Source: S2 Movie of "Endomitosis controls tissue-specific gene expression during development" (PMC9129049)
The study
The authors ask what having two nuclei does for polyploid intestinal cells of C. elegans. In endomitosis a cell enters mitosis but does not divide; in wild type, 12 to 14 of the 20 intestinal cells do this late in the first larval stage and become binucleated. The authors deplete mitotic proteins in the intestine only during this window, using auxin-inducible degradation.

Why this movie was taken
It is the auxin-treated movie, paired with an untreated control (S1 Movie). The live L1 larva is Pges-1::TIR1; AID::knl-1, so auxin should degrade KNL-1, a conserved kinetochore protein, in intestinal cells. Intestinal H2B-mCherry marks DNA (magenta); intestinal GFP-PH marks cell membranes (apparently grey-white here). Single panel, spinning disk confocal, 100x objective. The printed clock runs from 00:00 to 00:32, apparently hours:minutes, over 9 frames (about 4 min apart). For the related stills, time is counted from nuclear envelope breakdown. Scale bar 10 µm.

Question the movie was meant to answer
How do the chromosomes and nuclei of an intestinal cell behave through endomitosis when auxin is present to deplete KNL-1?

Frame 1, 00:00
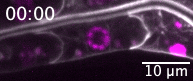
The system is the intestine of an L1 larva, a tube of paired epithelial cells around a narrow lumen. GFP-PH outlines the central cell: two bright parallel lines are probably the facing apical membranes along the lumen, a thin basal membrane faces the body cavity, and curved lateral membranes separate it from its neighbours.

In wild type, most of these cells enter a late-L1 mitosis, segregate their chromosomes and skip cytokinesis, leaving two nuclei in one cell. Segregation needs kinetochores, where KNL-1 helps build the outer layer that binds spindle microtubules and scaffolds checkpoint signalling. With auxin and intestinal TIR1, KNL-1 should be degraded, so the movie tests whether chromosomes can still separate into two nuclei. Depletion itself is not visible here.

The central cell has one nucleus, still before nuclear envelope breakdown as far as H2B can tell. Its H2B lies in clumps around a dark centre, a ring about 4.5 to 5 µm wide, as expected if chromatin is pressed to the nuclear periphery around a large nucleolus. The clumping could be early prophase condensation or ordinary interphase texture; one frame cannot decide.

The neighbour may be further on. It holds an intense, compact H2B mass at its basal side and a small H2B body about 5 µm away, apically, without GFP signal and so probably chromatin. GFP-PH strands converge beside the lateral membrane, perhaps around a spindle pole, so mitosis is possible there but unproven.

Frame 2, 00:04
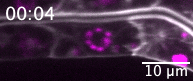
The central cell now looks to be in prophase. Over these four minutes its chromatin has resolved from a nearly continuous, grainy ring into about eight brighter H2B clumps with clear gaps between them, which favours condensation over the interphase texture left open earlier. The clumps are probably condensing chromosomes, singly or in groups. A diploid *C. elegans* cell has 12, and one optical section would miss some. A small focal shift, suggested by the blurrier lateral membranes, could add to the change.

The clumps still circle a dark centre, so the chromosomes probably remain against a largely intact nuclear envelope; the zone they enclose is also poor in GFP-PH, as a closed nucleus would be, although no envelope marker confirms this. Condensation relies mainly on mitotic kinases and condensin, so reaching this stage says little about KNL-1. Its loss should matter once spindle microtubules reach the chromosomes.

The neighbour's GFP-PH strands now form a clear star around a bright centre beside the lateral membrane, as membranes gathered around a spindle aster would. With its H2B still compact, that cell is probably already in mitosis, ahead of the central one, though its chromatin has not visibly changed.

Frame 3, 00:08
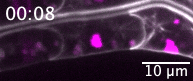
The central cell has probably entered prometaphase, because its chromosomes have left the nuclear periphery and gathered into one mass. In four minutes the ring of H2B clumps has become a solid body about 2.5 by 3 µm, and the dark centre has gone. Peak H2B rises steeply while the total stays nearly constant, as expected when the same chromatin packs into a smaller volume.

Nuclear envelope breakdown is the likely step, with spindle microtubules now reaching the chromosomes, but it is not shown directly. A GFP-PH-poor zone about 6 µm wide, as large as the former nucleus, still surrounds the mass. It may be bounded by envelope remnants, or be a spindle region from which membranes are kept out.

The mass is only slightly longer across the cell than along it, so a clump from failed kinetochore attachment and a normal metaphase plate, tilted or blurred by saturation, both remain possible. Separation will be the better test of KNL-1 loss.

Faint GFP-PH rays on both sides of the mass may be membranes arranged around spindle asters, and the neighbour keeps its stronger star. The neighbour's dense H2B has changed from a low mound to a taller, angular body but remains undivided, compatible with mitotic chromatin.

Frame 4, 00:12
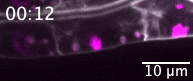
The chromosomes of the central cell remain together in one mass 4 to 8 minutes after probable nuclear envelope breakdown. H2B shows no second chromatin group and no stretching toward the cell's ends. Without KNL-1, microtubules should hold chromosomes too weakly to pull sisters apart, but a normal cell still in metaphase could look similar, so the failure is not yet established.

The mass now lies almost against the basal membrane, where a gap of about 1 to 1.5 µm was visible before. Poorly anchored chromosomes may drift, yet the lumen and lateral membranes also changed outline, so movement of the worm or focal plane could explain this, along with the dimmer, grainier H2B.

Faint branched GFP-PH lies on both sides of the mass, about 12 µm apart, compatible with membranes around two spindle poles, though no spindle marker tests this. The small basal spots are probably autofluorescent gut granules, since similar ones were present earlier.

The neighbour also appears to stay in mitosis. Its GFP-PH star persists as a bright focus near the apical end of the lateral membrane, now with sheet-like membranes below it, and its dense H2B remains undivided. The small spot on the flank of that H2B carries signal in both channels, so it is probably a granule too.

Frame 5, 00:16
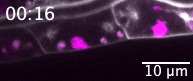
The chromosomes of the central cell still have not separated, now 8 to 12 minutes after probable nuclear envelope breakdown, while its presumed spindle poles look well apart. In the untreated control movie, two chromatin groups about 8.5 µm apart were visible within 6 minutes of the chromosomes forming one mass; here they have been one mass for 8 minutes, so delay or failure is becoming likely.

Two compact GFP-PH clouds, sharper than before, lie about 12 µm apart on either side of the H2B mass, probably membranes gathered around the poles. Their spacing has barely changed, so the poles had probably separated by 00:12. In *C. elegans* embryos, load-bearing chromosome attachments resist pole separation, and poles part early when attachments are defective [PMC6303103]; the same could be happening here.

The H2B has spread from about 2 to 3.5 µm along the cell, with a tail on the basal membrane but no gap. This could be weak stretching, loose chromosomes or a changed focal plane. The mass also lies basal to the line between the clouds, as poorly anchored chromosomes might.

The neighbour keeps its GFP-PH star, and its dense H2B remains undivided.

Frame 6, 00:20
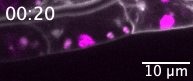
The central cell still keeps its chromosomes in one group 12 to 16 minutes after probable nuclear envelope breakdown, which makes failed segregation likelier. The H2B mass remains slightly over 3 µm long beside the basal membrane and keeps its tail, but shows no gap, so the broadening at 00:16 did not become separation. KNL-1 recruits BUB-1, which in *C. elegans* brings the checkpoint protein MAD-1 to kinetochores [PMC4680571], so its loss should not by itself cause a lasting arrest. The cell may be near mitotic exit with unsegregated chromosomes, but the chromatin is still compact and no reformed nucleus is visible.

The presumed spindle poles stay far apart, about 13.5 µm, though the GFP-PH cloud nearer the bright neighbour has faded. The aster may be waning, or that pole may be leaving focus.

In that neighbour, the GFP-PH star is still bright while the dense H2B has become smoother and rounder. This could be tighter compaction or the first step of nuclear reformation, but saturation hides its texture. The small body beside it carries GFP-channel signal as well and has sat there since 00:12, so it is probably a gut granule and not a stray chromosome.

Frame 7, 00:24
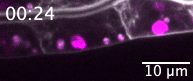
The central cell's presumed asters are now fading while all its visible chromatin stays in one group, 16 to 20 minutes after probable nuclear envelope breakdown. Both GFP-PH clouds have lost contrast and become diffuse wisps, which favours waning asters over my earlier alternative of one pole leaving focus, although the worm has shifted slightly. Falling CDK1 activity normally drives both aster shrinkage and nuclear reassembly, so the cell is probably beginning to leave mitosis without separation, as expected if KNL-1's attachment and checkpoint roles are missing.

Its chromosomes have barely decondensed so far. The H2B mass has drawn in its tail and become an oval just under 3 µm across, with one dimmer patch, but is as bright as before. Rounding may precede envelope assembly, which no marker here can show. No membrane furrow crosses the cell.

The neighbour is probably leaving mitosis too: its star has broken up into a web along the lateral membrane. Its main H2B mass is rounder but still compact, whereas the small apical H2B body has become wider and much dimmer, as loosening chromatin or a body leaving focus would. The spot beside the main mass is a gut granule, bright in both channels.

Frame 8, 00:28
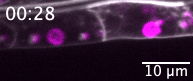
The central cell is now rebuilding a single nucleus around its unsegregated chromosomes, 20 to 24 minutes after probable nuclear envelope breakdown. In these four minutes its H2B has changed abruptly from a dense oval about 2.6 µm across to a round, mottled body about 3.3 µm wide with a smooth rim and roughly half the brightness. This is what decondensing chromatin would do inside a re-forming envelope swelling by nuclear import, although no envelope marker tests it. No second nucleus is visible in this plane, and no membrane divides the cell. If replication was complete before mitosis, this one nucleus should hold the DNA that wild type splits between two.

The GFP-PH clouds have not returned, supporting mitotic exit.

The neighbour's main H2B body also remains one mass, with small dark gaps that hint at loosening. Its apical H2B body has spread into a dim, diffuse patch, so chromatin may be decondensing in two places there, or a second nucleus may lie out of focus. The compact spot touching the main mass is offset between channels like the gut granules, by movement between exposures.

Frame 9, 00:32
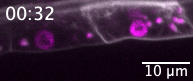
The central cell is returning to interphase with one visible nucleus, 24 to 28 minutes after probable nuclear envelope breakdown. The nucleus has swollen from about 3.3 to 3.7 µm and its H2B is dimmer, with a paler interior, as continued decondensation and nuclear import would produce. It remains smaller than the nucleus at the start, about 4.5 µm by the same measure, so expansion is probably unfinished.

The neighbour changed most: its dense H2B has opened into a ring around a darker centre, probably chromatin loosening around a re-forming nucleolus. This strengthens the earlier reading of mitosis and exit there. Its nuclear count is not secure, because the second, apical H2B body, compact at first and now diffuse, lies just above the ring. It could be chromatin that stayed apart in this cell, or an out-of-focus nucleus.

No membrane divides the central cell. Mitotic entry and exit thus proceeded without visible chromosome separation, leaving one nucleus, presumably with doubled DNA, instead of two. In the untreated control movie the chromosomes do separate and two nuclei form in one cell, so the contrast fits KNL-1 loss, although depletion is not measured here.

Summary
The L1 intestine is a tube of paired epithelial cells. In wild type, most of them enter mitosis, separate their chromosomes and skip cytokinesis, becoming binucleate. Kinetochores containing KNL-1 link the chromosomes to spindle microtubules.

The central cell began with one nucleus (00:00), and its chromatin condensed into clumps (00:04). By 00:08 the chromosomes had collapsed into one compact H2B mass, probably after nuclear envelope breakdown, although a GFP-PH-poor zone the size of the old nucleus still surrounded them. They then stayed together, later lying near the basal membrane, while GFP-PH clouds, probably membranes around spindle poles, stood about 12 to 13.5 µm apart (clearest at 00:16). The H2B broadened but never split. By 00:24 the clouds had faded while the chromatin was still compact. Between 00:24 and 00:32 it decondensed into one mottled nucleus, growing from about 2.6 to 3.7 µm, with no membrane dividing the cell. The neighbour showed a GFP-PH star from 00:00 to 00:20 and then an opening H2B ring, so it probably also went through mitosis, starting earlier.

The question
With auxin present, the central cell's chromosomes condense, gather and decondense without visible separation, and one nucleus re-forms instead of two. The cell enters and leaves mitosis but remains mononucleate, presumably with doubled DNA in that nucleus.

The movie answers the behavioural question fairly clearly for this cell: 00:00 to 00:08 show entry, 00:12 to 00:20 failed separation, and 00:24 to 00:32 exit. The untreated control (S1 Movie) gives the contrast: its chromosomes form one mass at 00:12, stand in two groups about 8.5 µm apart at 00:18, and remain as two nuclei to 01:18. A commentary on the study likewise says KNL-1 depletion blocks division of the nucleus and leaves mononucleate cells [PMC9132275]. Attribution in this particular cell remains indirect, because depletion is not measured, each movie follows few cells, and the 4-minute interval and apparently single plane could miss brief stretching or a second nucleus elsewhere. The neighbour is weaker evidence, since a second H2B body on its apical side leaves its nuclear count open.

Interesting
1. GFP-PH gathers at the presumed spindle poles and disperses before the chromatin decondenses. Asters may collect internal membranes carrying the PH domain's lipid, or simply concentrate the reporter. I am fairly confident of the pattern here but not of its cause, and the control shows no comparably clear clouds, perhaps because of its focal plane or expression level. Co-imaging tubulin, an ER or endosome marker and a PH mutant unable to bind lipid would test it.

2. The central cell's unsegregated chromosomes form one rounded nucleus, with no convincing micronuclei. They may stay clustered because weak attachments leave them undispersed, or because BAF-1 binds them together, as BAF cross-bridges chromosomes in other animals [PMC11835388]. Confidence is moderate, given the limited depth. Z-stacks with a lamin marker, and BAF-1 depletion, would help.

3. The neighbour has a small H2B body about 5 µm from its main mass, compact until 00:20 and diffuse from 00:24. It carries no GFP signal, unlike the gut granules, so it is probably chromatin. Stray chromosomes could have formed a separate small nucleus, residual KNL-1 could have allowed partial segregation before the movie began, or it could belong to an out-of-focus nucleus. Confidence is low. Z-stacks from mitotic entry with tagged KNL-1 would separate these.

